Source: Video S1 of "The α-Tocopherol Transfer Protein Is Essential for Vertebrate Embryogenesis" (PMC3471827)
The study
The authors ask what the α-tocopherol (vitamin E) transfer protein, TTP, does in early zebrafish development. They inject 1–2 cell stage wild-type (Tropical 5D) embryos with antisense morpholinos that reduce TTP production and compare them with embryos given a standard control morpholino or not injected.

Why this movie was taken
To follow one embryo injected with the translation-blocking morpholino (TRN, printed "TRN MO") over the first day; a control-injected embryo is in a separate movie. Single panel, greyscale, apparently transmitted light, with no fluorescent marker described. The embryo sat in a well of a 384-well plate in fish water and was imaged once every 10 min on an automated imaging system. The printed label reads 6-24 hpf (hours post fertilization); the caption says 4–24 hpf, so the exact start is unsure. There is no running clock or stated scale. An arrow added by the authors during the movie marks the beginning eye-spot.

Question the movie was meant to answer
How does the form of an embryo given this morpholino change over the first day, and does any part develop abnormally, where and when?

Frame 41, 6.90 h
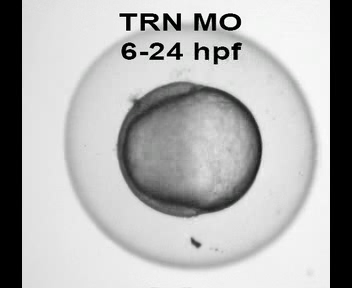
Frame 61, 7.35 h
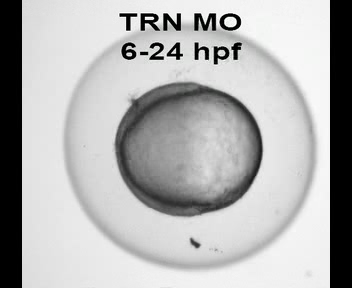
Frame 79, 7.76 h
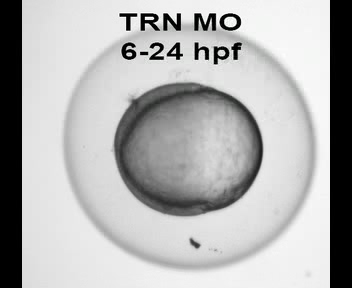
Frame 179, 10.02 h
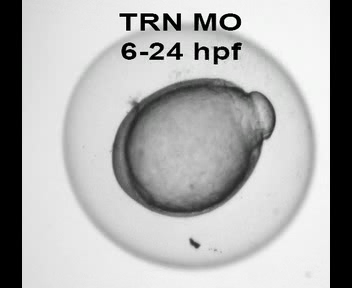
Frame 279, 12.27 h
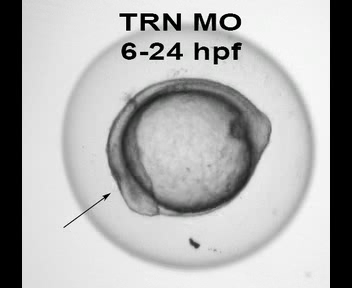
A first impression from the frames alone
The closing margin waists the yolk and squeezes out a narrow-necked knob, yet epiboly closes and no yolk leaks. Frames: an indentation at the margin by about 8.05 h deepens, and at 9.59-10.11 h a bulb of bare yolk protrudes through a tight neck; by 10.62 h it is gone with no spilled yolk. The band behind the neck is pale and creased. According to the notes, the control stays round, though its last closure is out of profile. Known: actomyosin in the yolk syncytial layer constricts the margin after the equator, and premature constriction in betty boop (loss of yolk-cell MAPKAPK2) bursts the yolk (PMC2652113). Inference: constriction may outrun deep-cell spreading, or yolk cortex stiffness may be changed, in a milder and survivable form. The background predicts no gastrulation phenotype, so this would be an earlier effect than the head defect.

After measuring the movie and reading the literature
Bulging yolk plug before a fish embryo closes
In one morpholino-injected zebrafish embryo (1 of 1 filmed), the cell sheet closing over the yolk indents it so that bare yolk bulges out as a dome and then closes with no visible leak; similar bulges are known from other cell-spreading defects, and the single control was too tilted at the end to say how abnormal this one is.

What could not be tested comes first. There is one embryo per treatment. No second TRN embryo, second-morpholino movie, rescue, or control filmed squarely through closure exists, and nothing labels the cell layers or actomyosin. Cause and mechanism are therefore open.

During late epiboly the cell sheet must shrink its rim over the vegetal yolk. In 1 of 1 TRN embryo the closing rim indents the yolk, and bare yolk stands out as a dome. Notches on the outline deepen from noise to 4.4 pixels and vanish, while aspect ratio goes from 1.06 to 1.31 and back to 1.18. The first description goes too far. The cap is as wide as its neck at every stage, with only slight overhang by eye, so it is a domed plug, not a narrow-necked knob. At the stated onset the notch is still noise; it exceeds the control's range only from frame 149. No leak is seen, but my volume estimate drifts by 7 to 14% in the control, so a small loss cannot be excluded. The clock is stretched: exposures repeat ten times, and at ten-minute intervals frames 99-199 last about 100 minutes.

The control stays at 1.01 to 1.04 during closure, then reaches 1.21 itself once closed, as TRN does. It lies obliquely. Simulated tilt of the TRN outline leaves 1.15 at 40 degrees but only 1.06 at 60. By eye the control is near 40 degrees at mid-closure, so it was probably rounder then; later it cannot be compared. An ordinary plug in perfect profile is a serious rival.

If abnormal, the shape has precedents. Chp morphants have a bulging yolk plug with deep cells missing from the leading edge, which fits the pale band beyond the blunt thick tissue here. Camsap2a mutants elongate, finish and survive. Betty boop squeezes at half coverage within 20 to 30 minutes and bursts, a poor match.

The source paper says all embryos appeared normal through gastrulation, and Figure 4 skips from 6 to 11 hpf. The bulge is unreported there, but it does not show a TTP role: the dose was set for nearly full penetrance, no mRNA rescue is reported, and another ttpa morpholino had non-specific effects. Diet-deprived embryos are reported to gastrulate normally, though closure was not tested.

What remains new is small: a mild, self-resolving bulging plug in one ttpa morpholino embryo. A fair test would be blinded aspect and notch measurements in side-held TRN, EXC, control and rescued siblings.

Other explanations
1. Ordinary late-epiboly yolk plug in an embryo that happens to lie in exact side view, about 35%. For: yolk plugs bulge somewhat before closing (established knowledge); closure succeeds; control is tilted. Tilt simulation, revolving the TRN outline (f169): aspect 1.306 at 0 deg, 1.215 at 30, 1.152 at 40, 1.087 at 50, 1.057 at 60. My eye estimate from the control margin ellipse is about 40 deg at f129-159, not measured; later tilt seems steeper and would hide a knob. Against: 1.31 is large and the control at mid-closure is 1.01-1.02.
The following are possible causes if the defect is real, and overlap with the best explanation:
2. Non-specific morpholino or injection effect. For: about 1 mM in 2-4 nl, dose chosen for nearly 100% penetrance, no mRNA rescue reported, another ttpa morpholino had non-specific p53 effects. Against: EXC morpholinos gave the same 1-day phenotype and p53 co-injection did not rescue it; epiboly was not scored in either.
3. Betty boop-like premature squeeze, about 5%. Against: onset after the equator, gradual, no burst.
4. Rab5ab/Camsap2a-like weak ring and poor membrane removal, about 10%. For: elongated embryos; camsap2a mutants survive. Against: those are delayed; here shield-like start to closure takes about 198 file frames against about 170 in the control, by eye-staging, small and uncertain.
5. Dorsalisation or poor egg quality, 5-10%, not excluded.
6. Optical, splice or scale artefact: excluded; smooth over about ten successive exposures and independent of threshold.

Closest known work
Nearest: PMC2853574 (opened, passages). Both Chp morpholinos gave 'bulging yolk plug at the vegetal region' and delayed epiboly, deep cells depleted at the leading edge, rescued by mRNA. Same: bulging plug and probable deep-cell lag. Differs: failure to close and death in severe cases; different gene; replicated and rescued. What is left as new here: only that one ttpa TRN morpholino embryo shows a mild, self-resolving version.
PMC2652113 (opened, passages): betty boop squeezes at 50% epiboly and bursts; in hypertonic medium the blastoderm pinches off and heals to 1 day; mtx2 morphants constrict on normal schedule. Same: marginal constriction. Differs: earlier, harsher.
PMC12912265 (opened, passages): camsap2a mutants, some elongated, complete epiboly and survive. Differs: 1-1.5 h delay.
PMC8585776 (opened, passages): rab5ab yolk morphants become ellipsoid and arrest, with constriction ahead of the margin at high dose.
PMC3008747 (opened, passages): cofilin 1, deep layer lags outer layer. PMC4632309 (opened, passages): nrz loss squeezes the embryo early. PMC3798184 (opened, passages): ethanol epiboly defects; no plug shape in the passages.
PMC7506018 (opened, passages): vitamin E-deprived embryos 'undergo normal gastrulation', by goosecoid at 6 hpf, which does not test closure; ttpa mRNA in yolk syncytial layer at 12 hpf. PMC8235169: search result only.

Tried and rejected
First mask clipped the knob; widened in a check. Width profiles on a free axis chose oblique cuts, giving a 'pinch' of up to 5.5 px that is not a neck measurement; dropped for contour notches. Hull concavities of 3-4.5 px at upper left in a check come from debris stuck to the embryo and were left out. Smaller TRN size rejected as magnification. 'Wider bulb than neck' rejected. Large yolk loss rejected; small loss not excluded, because control volume drifts 7% by f219 and 14% by f299. Tilt simulation: 0-degree values at f139 (1.80) and f159 (1.88) are rendering errors and unused. A round inclusion in the yolk near the closure site, f289-575, may be Kupffer's vesicle or a closure remnant; unresolved, not claimed.

